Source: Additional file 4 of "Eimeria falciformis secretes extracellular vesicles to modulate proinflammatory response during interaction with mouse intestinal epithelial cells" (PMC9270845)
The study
The authors put freshly excysted sporozoites (the invasive stage) of the mouse gut parasite E. falciformis together with mouse intestinal epithelial cells (MIECs) inactivated with 4% paraformaldehyde. They collect the culture medium to study what is released, and separately test vesicle preparations on untreated MIECs.

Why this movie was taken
It is one of four recordings of the cultures: inactivated MIECs alone, or with parasites, each before and after incubation. This one is parasites plus inactivated MIECs after incubation. By the methods, about 1 million MIECs received 2 million sporozoites for 18 h at 37 °C in 5% CO2. The view is a single greyscale panel, apparently transmitted light with no fluorescent marker; the microscope, magnification and scale are not given. The printed clock runs from 00:00:28 to 00:01:04, apparently recording time in seconds, not incubation time. The field or focus may change during the clip.

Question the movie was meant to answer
What do the parasites and the inactivated cells look like after incubation together, and does anything in the culture move or change?

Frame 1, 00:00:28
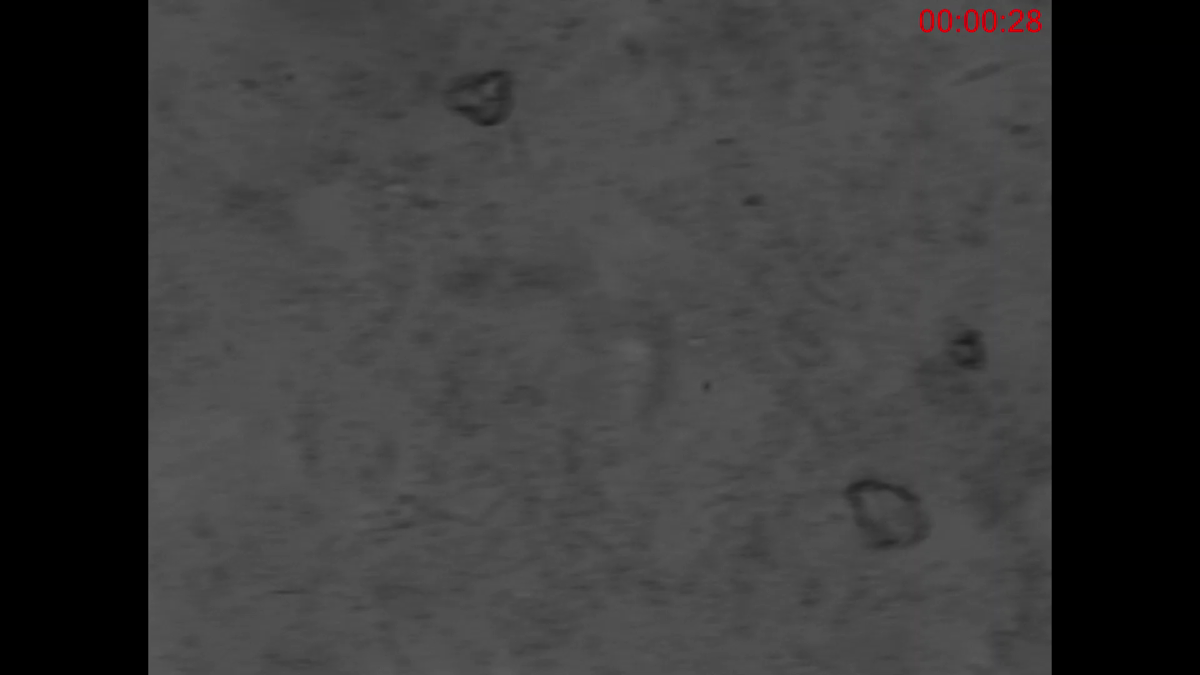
The system pairs a living parasite with a host cell that can no longer respond. Eimeria sporozoites are slender, polarised cells that, in work on apicomplexans generally, glide using an actin-myosin motor beneath the membrane and release micronemes and rhoptries from the apical end to attach and invade. Paraformaldehyde crosslinks the epithelial cells' proteins, stopping their metabolism and secretion while probably leaving some surface molecules for parasites to touch. Material that accumulates in the medium beyond that from fixed cells alone can therefore be attributed mainly to the parasite, and movement driven from within a cell should also be the parasite's.

After about 18 h together, the culture here is sparse. Three bodies stand out: a large, irregular ring with a pale interior, a compact angular body with internal structure, and a smaller dark one. The large ring is probably a fixed epithelial cell or its remnant; the other two could be shrunken cells, debris or rounded parasites, and without a scale I can't decide. A faint, thin, tapered profile far from the ring has a sporozoite-like outline, but is too indistinct to identify. Scattered specks may be debris; secreted vesicles would mostly be too small to resolve. One frame cannot show whether anything is alive, so motion is the next test.

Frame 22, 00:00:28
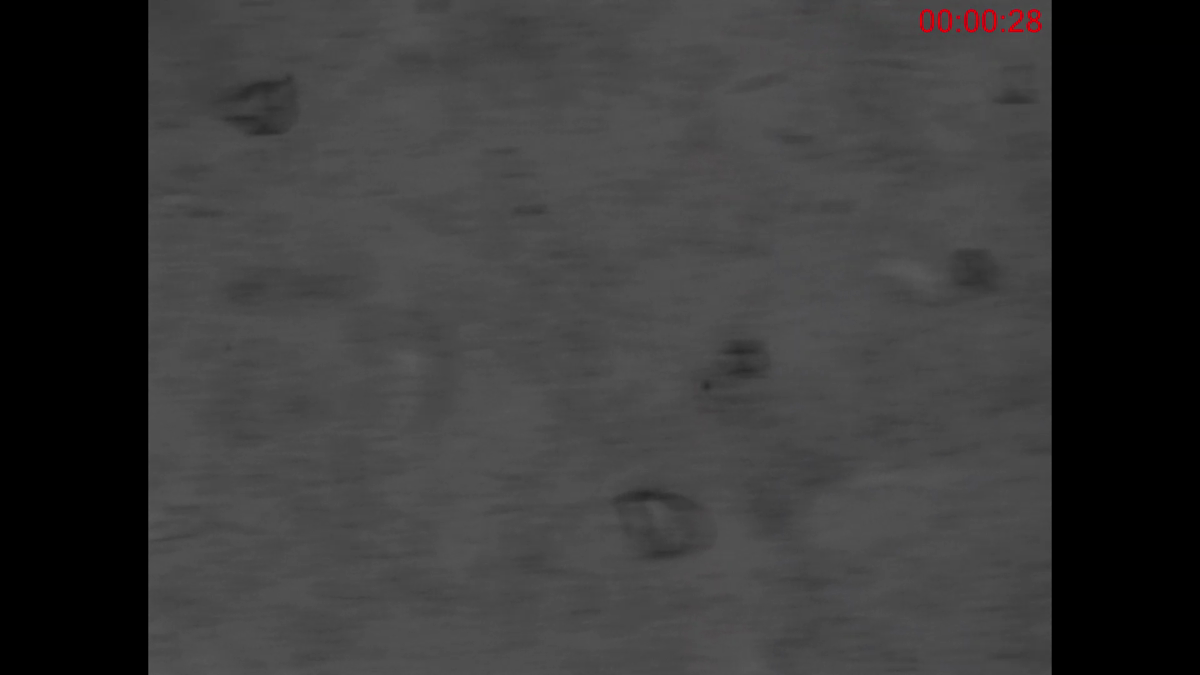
No cell shows movement of its own in this interval: the ring, the angular body, the small dark body and the thin tapered profile all shift together and keep their spacing, so the field is being moved past them. If the tapered profile is a sporozoite, it made no detectable glide relative to its neighbours. However, the clock stays within one second, and apicomplexan sporozoites elsewhere glide at roughly micrometres per second and often pause, so this cannot tell a dead parasite from a resting one.

My earlier "sparse" was wrong: when the field briefly stops, fine granular material proves widespread, with a second slender, sporozoite-like profile beside the angular body. The granules probably mix fragments of fixed cells, parasite residue and precipitated protein; their appearance cannot identify them as secretion. The angular body sharpens into a lobed, thick-edged outline and the ring into a crisp, unbroken-looking boundary, which could be a fixed cell or perhaps an empty wall carried over from excystation.

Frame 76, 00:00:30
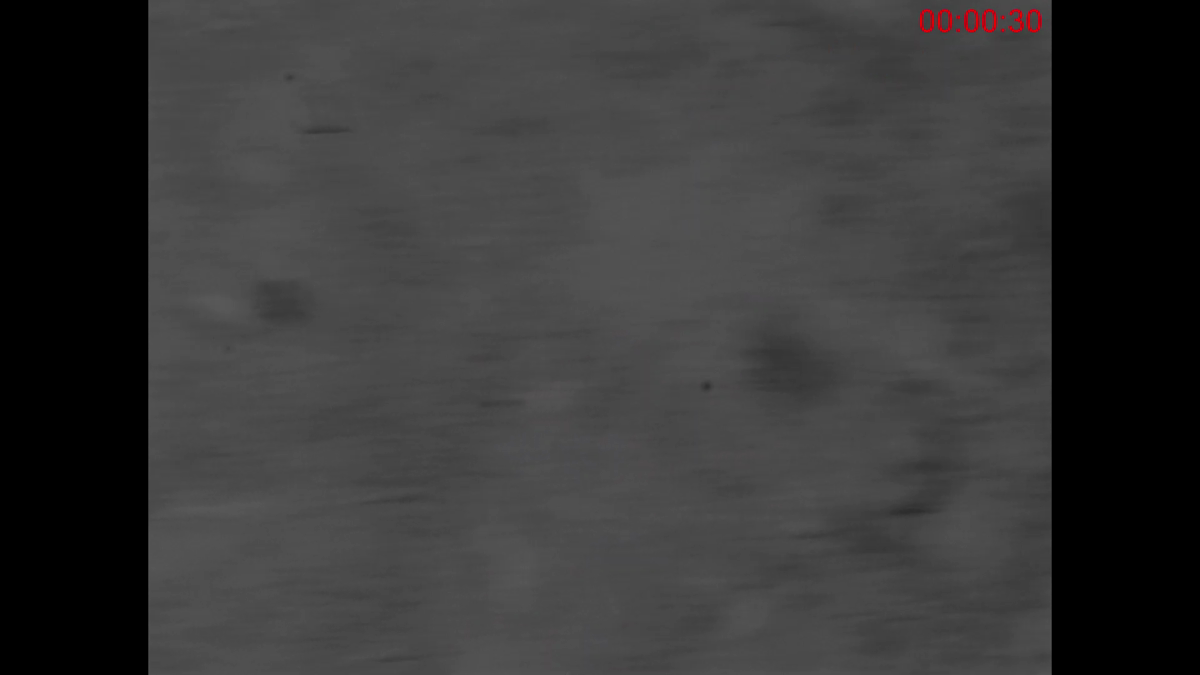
The parasites barely stir while the field is held still for about a second. Slender rods, one straight and one gently curved, lie among the granules with a small pale spindle, all about the right shape for sporozoites, and none glides or turns. The straight rod does bow slightly within about half a second, and a compact dark body near it lengthens a little, while the spindle and the curved rod keep their shape. Such small changes could be a living cell flexing or rolling, or a loosely held one shifting as the culture settles after being moved, so they hint at life after 18 h without showing it. The fixed cells do nothing detectable.

The granules are not rigidly fixed: each wanders by a small fraction of a rod's length while the patches they form keep their outlines. They are probably fine particles jostled by thermal motion and only loosely held to the surface. Faint rounded outlines lie among them, so some of this layer may be flattened, fixed epithelial cells, which weakens my reading of it as mainly loose debris. The small dark body resolves into a thick-rimmed oval with a pale centre, perhaps a shrunken cell or excystation remnant.

The field then moves on, carrying these bodies away together and bringing in others too blurred to identify.

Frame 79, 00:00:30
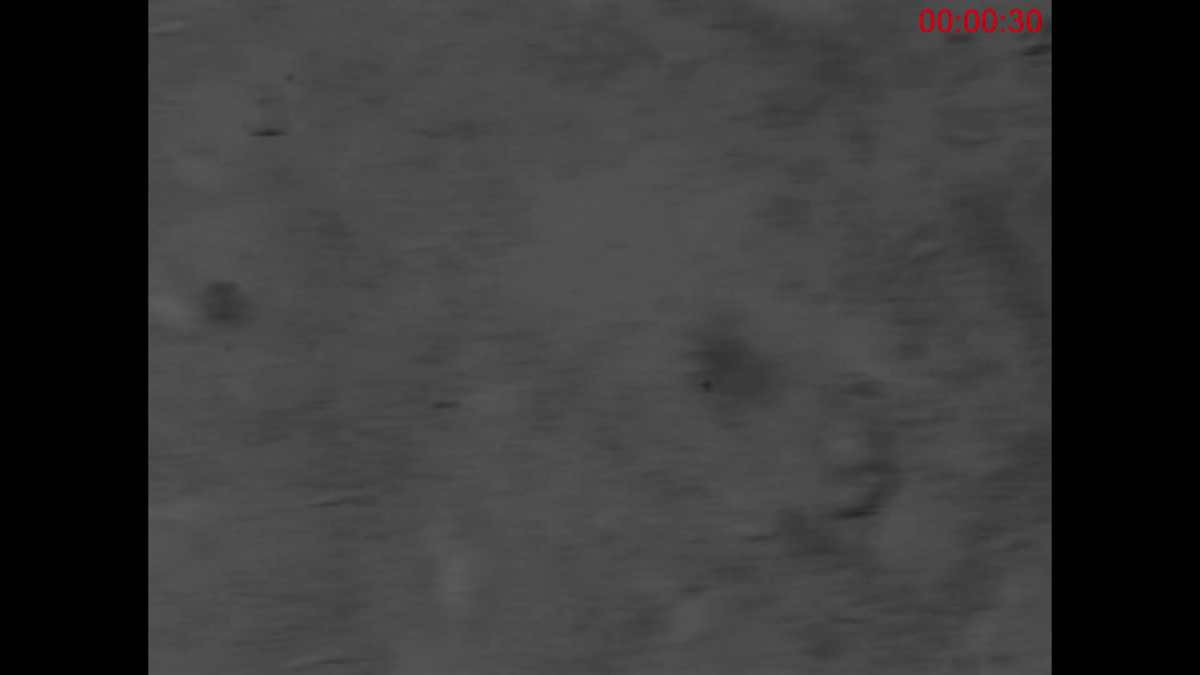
The parasites and fixed cells show no movement of their own here. The short dark profiles, the two diffuse dark bodies and the curved edge all shift by about the same distance in the same direction, as expected when the stage carries a settled layer past the lens. A sporozoite gliding under its own motor should change its spacing from its neighbours, and none does so detectably. The interval is under a second and the profiles are smeared, so slow gliding or bending could be hidden and viability stays open.

As the smear lessens, the curved edge reads as part of a rounded boundary around a paler interior, possibly a fixed epithelial cell or an empty wall. The diffuse bodies probably lie at another depth, so the material seems to be layered.

Three small dark dots hold their place while everything else travels, so they are marks in the optics, not swimming parasites; some specks I earlier called possible debris may be the same.

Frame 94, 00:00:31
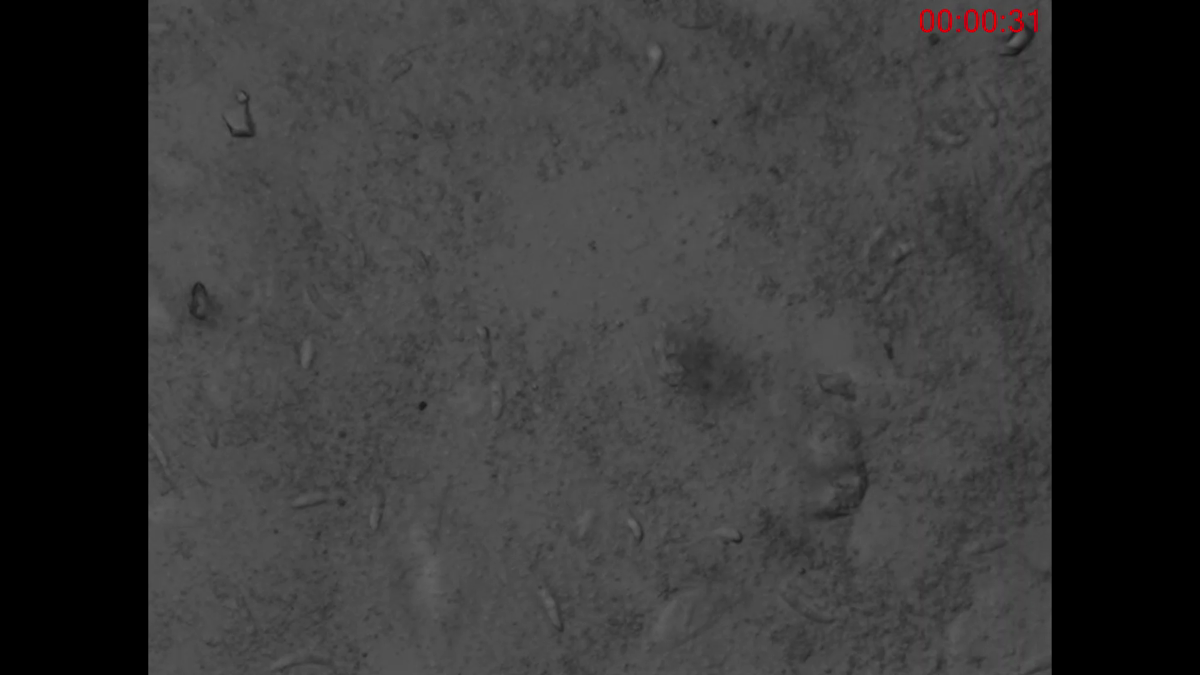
The likely parasites remain on the settled layer without detectable movement of their own. As the field comes to rest, roughly ten slender bodies resolve, some straight, some curved like commas, one with a swollen, bright end. These fit sporozoites; the swelling could be a refractile body, the large storage inclusion known in *Eimeria* sporozoites, or a cell rounding up as it degenerates. During the rest, which lasts less than half a second, none bends, turns or changes its spacing from its neighbours, so slow movement could be missed. They point in many directions and do not gather around the cell-like bodies, so I see no clear attachment or entry.

The curved edge now borders a domed, lobed mass, more like a fixed cell or small clump than an empty wall. Bare patches interrupt the granules, and the patches keep their outlines, consistent with a residue lying on the surface.

One diffuse body I placed at another depth was mostly motion-smeared: it sharpens into a thick-rimmed oval, while the other stays blurred and is probably out of focus.

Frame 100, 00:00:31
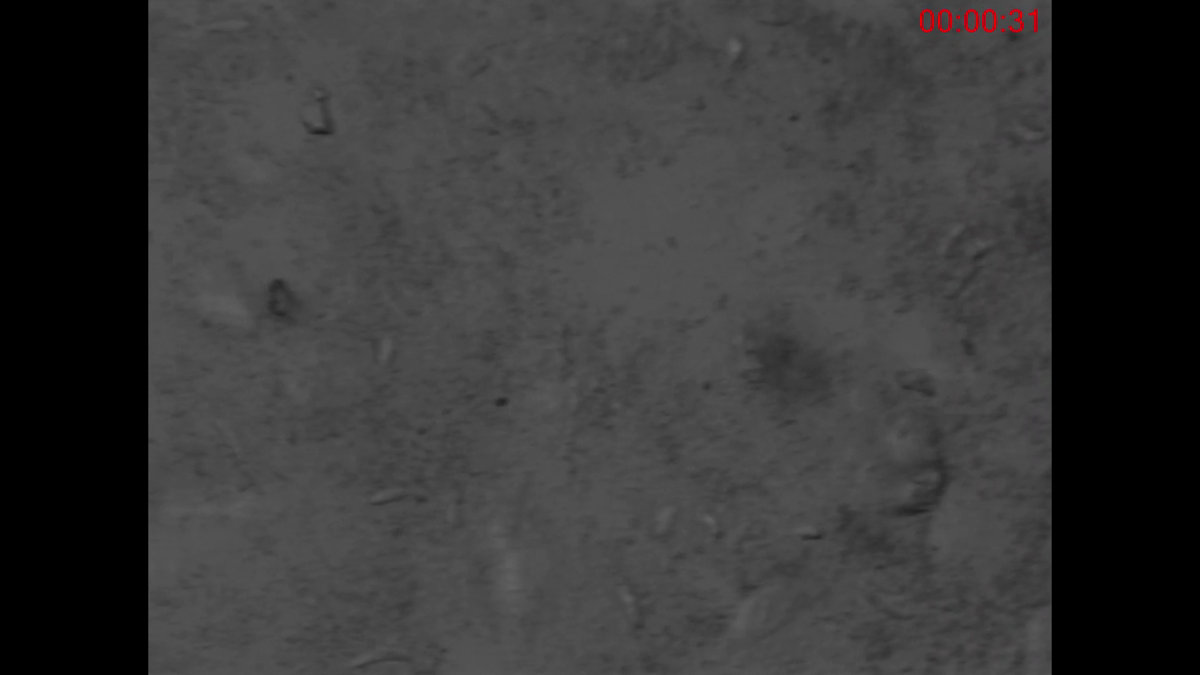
The parasites and fixed cells again do nothing of their own: the slender sporozoite-like bodies, the lobed cell-like mass and the thick-rimmed oval are carried the same way by nearly equal distances. The comma-shaped body near the mass looks shorter and straighter, but its ends are smeared along the direction of travel, so this is no sign of a parasite flexing. The bright-ended body keeps its swelling and its place among its neighbours.

The mass holds its outline through the fast displacement and keeps its spacing from the small fragment beside it and from the bare patch next to it. It therefore probably rests on the same surface as the granules, like a fixed cell or clump, rather than floating.

One dot beside the diffuse body stays put, as expected for a mark in the optics, but several other dark specks travel with the culture, so those are real particles. The interval, under a second, leaves viability and slow gliding unresolved.

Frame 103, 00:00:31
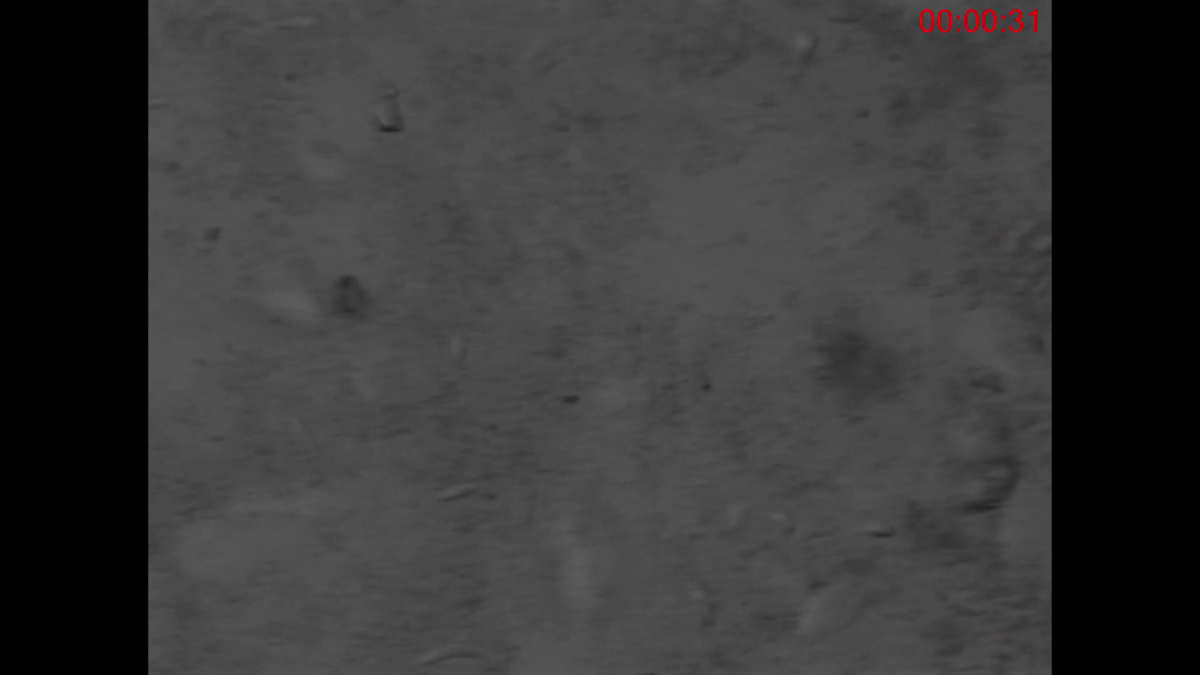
The parasites and fixed cells again show no movement of their own; the culture is carried sideways as one sheet. The slender sporozoite-like bodies, the bright-ended body, the thick-rimmed oval and the lobed mass all travel nearly the same distance and keep their spacing. Two short slender bodies near the mass almost vanish, but they lie across the direction of travel and are smeared out, while those lying along it stay distinct, so this is not parasites leaving or entering a cell.

The diffuse dark body keeps pace too, so it belongs to the culture. If it sits above the focal plane, it is probably a clump or rounded cell resting on the layer, since a freely floating one might lag or drift. A smooth, arched pale area coming into view could be another bare patch or a flattened fixed cell. The interval is under a second, so viability remains open.

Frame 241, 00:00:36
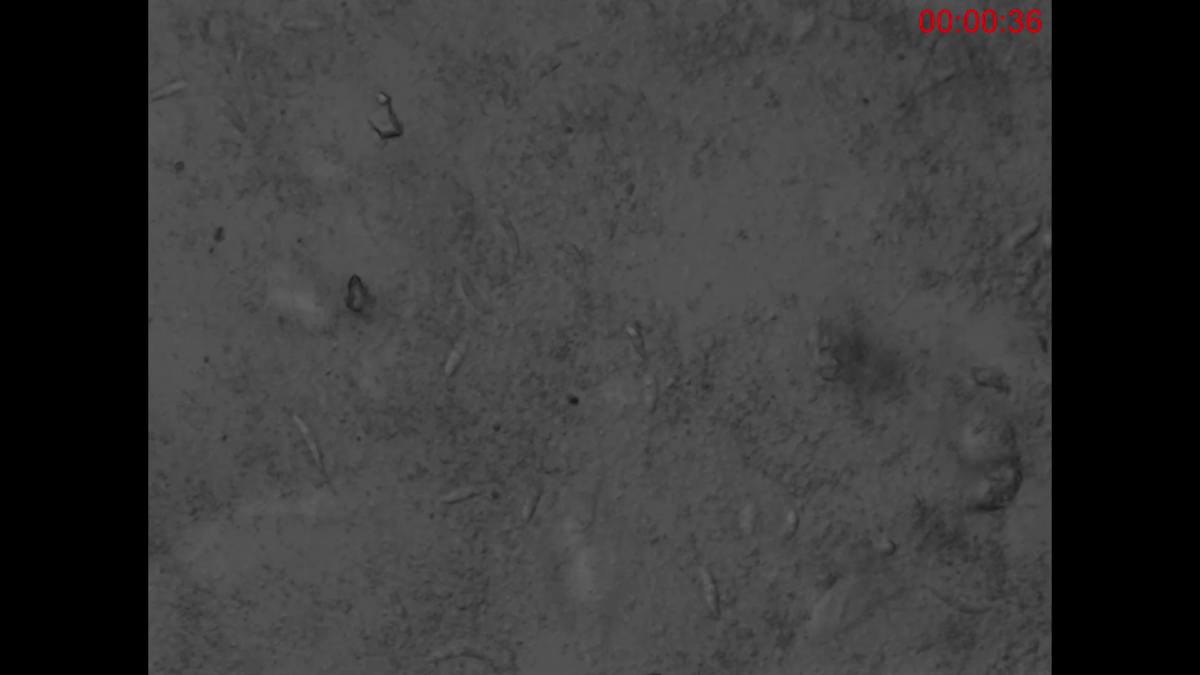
Several of the sporozoite-like bodies move by themselves while the culture is held still for about four seconds, so some parasites may still be alive after 18 h. The bright-ended body near the lobed mass starts slowly, then shifts about a third of a typical sporozoite length and looks rounder, while the comma-shaped body beside it turns by roughly 40-50° almost in place. Near the thick-rimmed oval, a short, upright body hardly turns for over two seconds, then tilts by roughly 20° into a longer, slanted rod as it drifts sideways. A slender body farther on, with two bright globules inside that could be paired refractile bodies, also becomes steeper. The oval and the mass stay put.

In *Toxoplasma*, an actin-myosin motor drives gliding, and partial contact gives twirling or pendulum motion (PMC11631758); that may be happening here. The bright-ended body moves largely sideways, so a swing fits better than a straight glide. The angular body tilts slightly in the first second or so and then stops, as a particle still settling would, and residual flow could rock loosely held bodies in the same way. The upright rod does the opposite, turning only after the culture has settled, which favours its own motor.

Many slender bodies stay still, and none visibly enters a cell.

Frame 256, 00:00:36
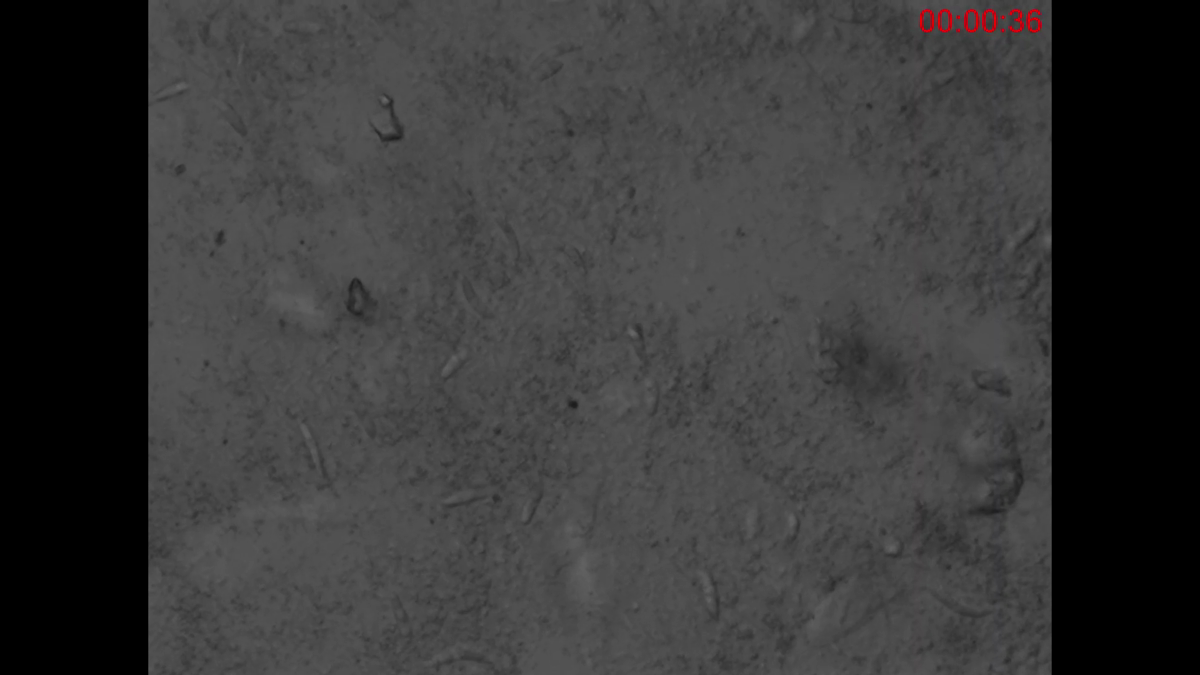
Several of the likely sporozoites are turning on the settled layer, which strengthens the case that some are still alive after 18 h. The rod near the thick-rimmed oval keeps tilting away from upright. A longer, curved rod on the same side of the field straightens and becomes steeper as one end swings while its tapered end stays nearly in place, so it may be flexing as well as pivoting. A third rod, beside a small dark dot, probably levels slightly. The bright-ended body also creeps relative to the lobed mass.

Granule patches and the mass stay put apart from a small shared shift near the end. The rods do not turn toward a common axis, as a simple current would tend to make them, so motor-driven pulling against partial attachments fits better, though loose bodies rocking remains possible. None makes a clear forward glide or enters a cell.

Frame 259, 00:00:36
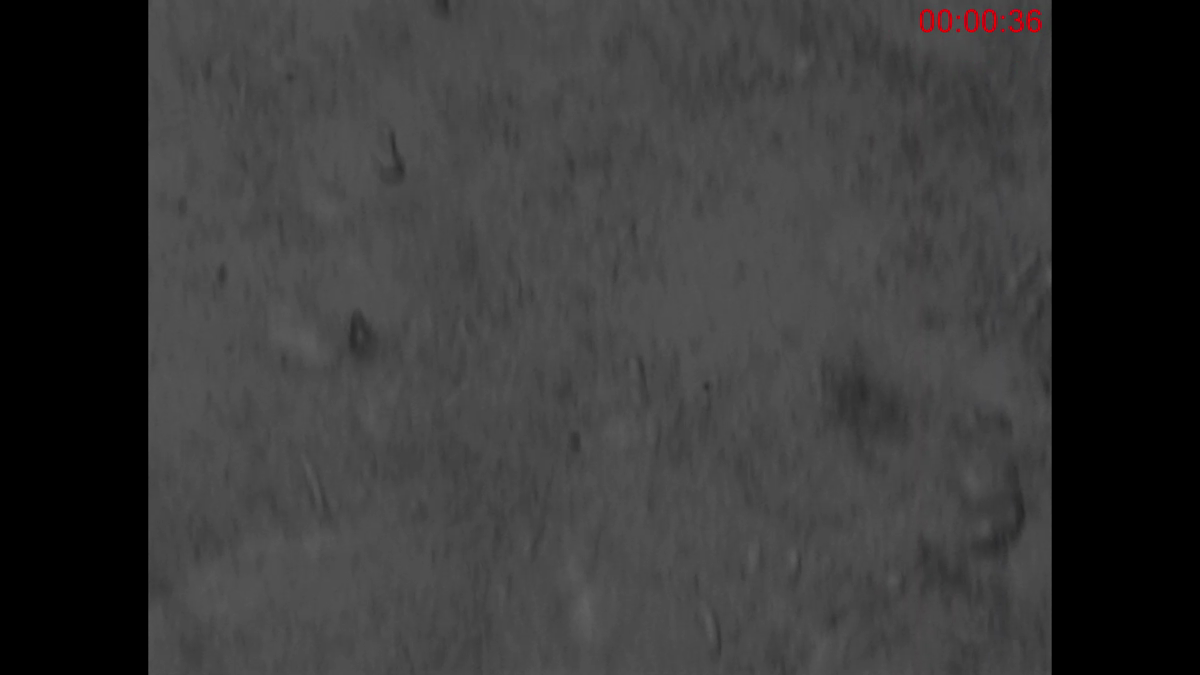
The parasites' turning can't be followed here, because the culture is being carried past the lens again. The longer rod that had been straightening, the bright-ended body, the thick-rimmed oval and the lobed mass shift together by similar distances. The long rod keeps roughly its steep slope, and the bright-ended body keeps its spacing from the mass, so neither visibly swings or comes loose as the culture moves. That suggests they are held to the layer at least weakly, though it doesn't show that a motor drove their earlier turning.

The slanted rod near the oval and the nearly level rod beside the dark dot fade from view. Both lie across the direction of travel, where smearing hides thin bodies, so this is not evidence of parasites leaving or entering cells. The angular body's apparent thinning has the same cause. The diffuse dark body keeps pace too, which still fits a clump resting on the layer. The case for living parasites therefore still rests on the preceding pause.

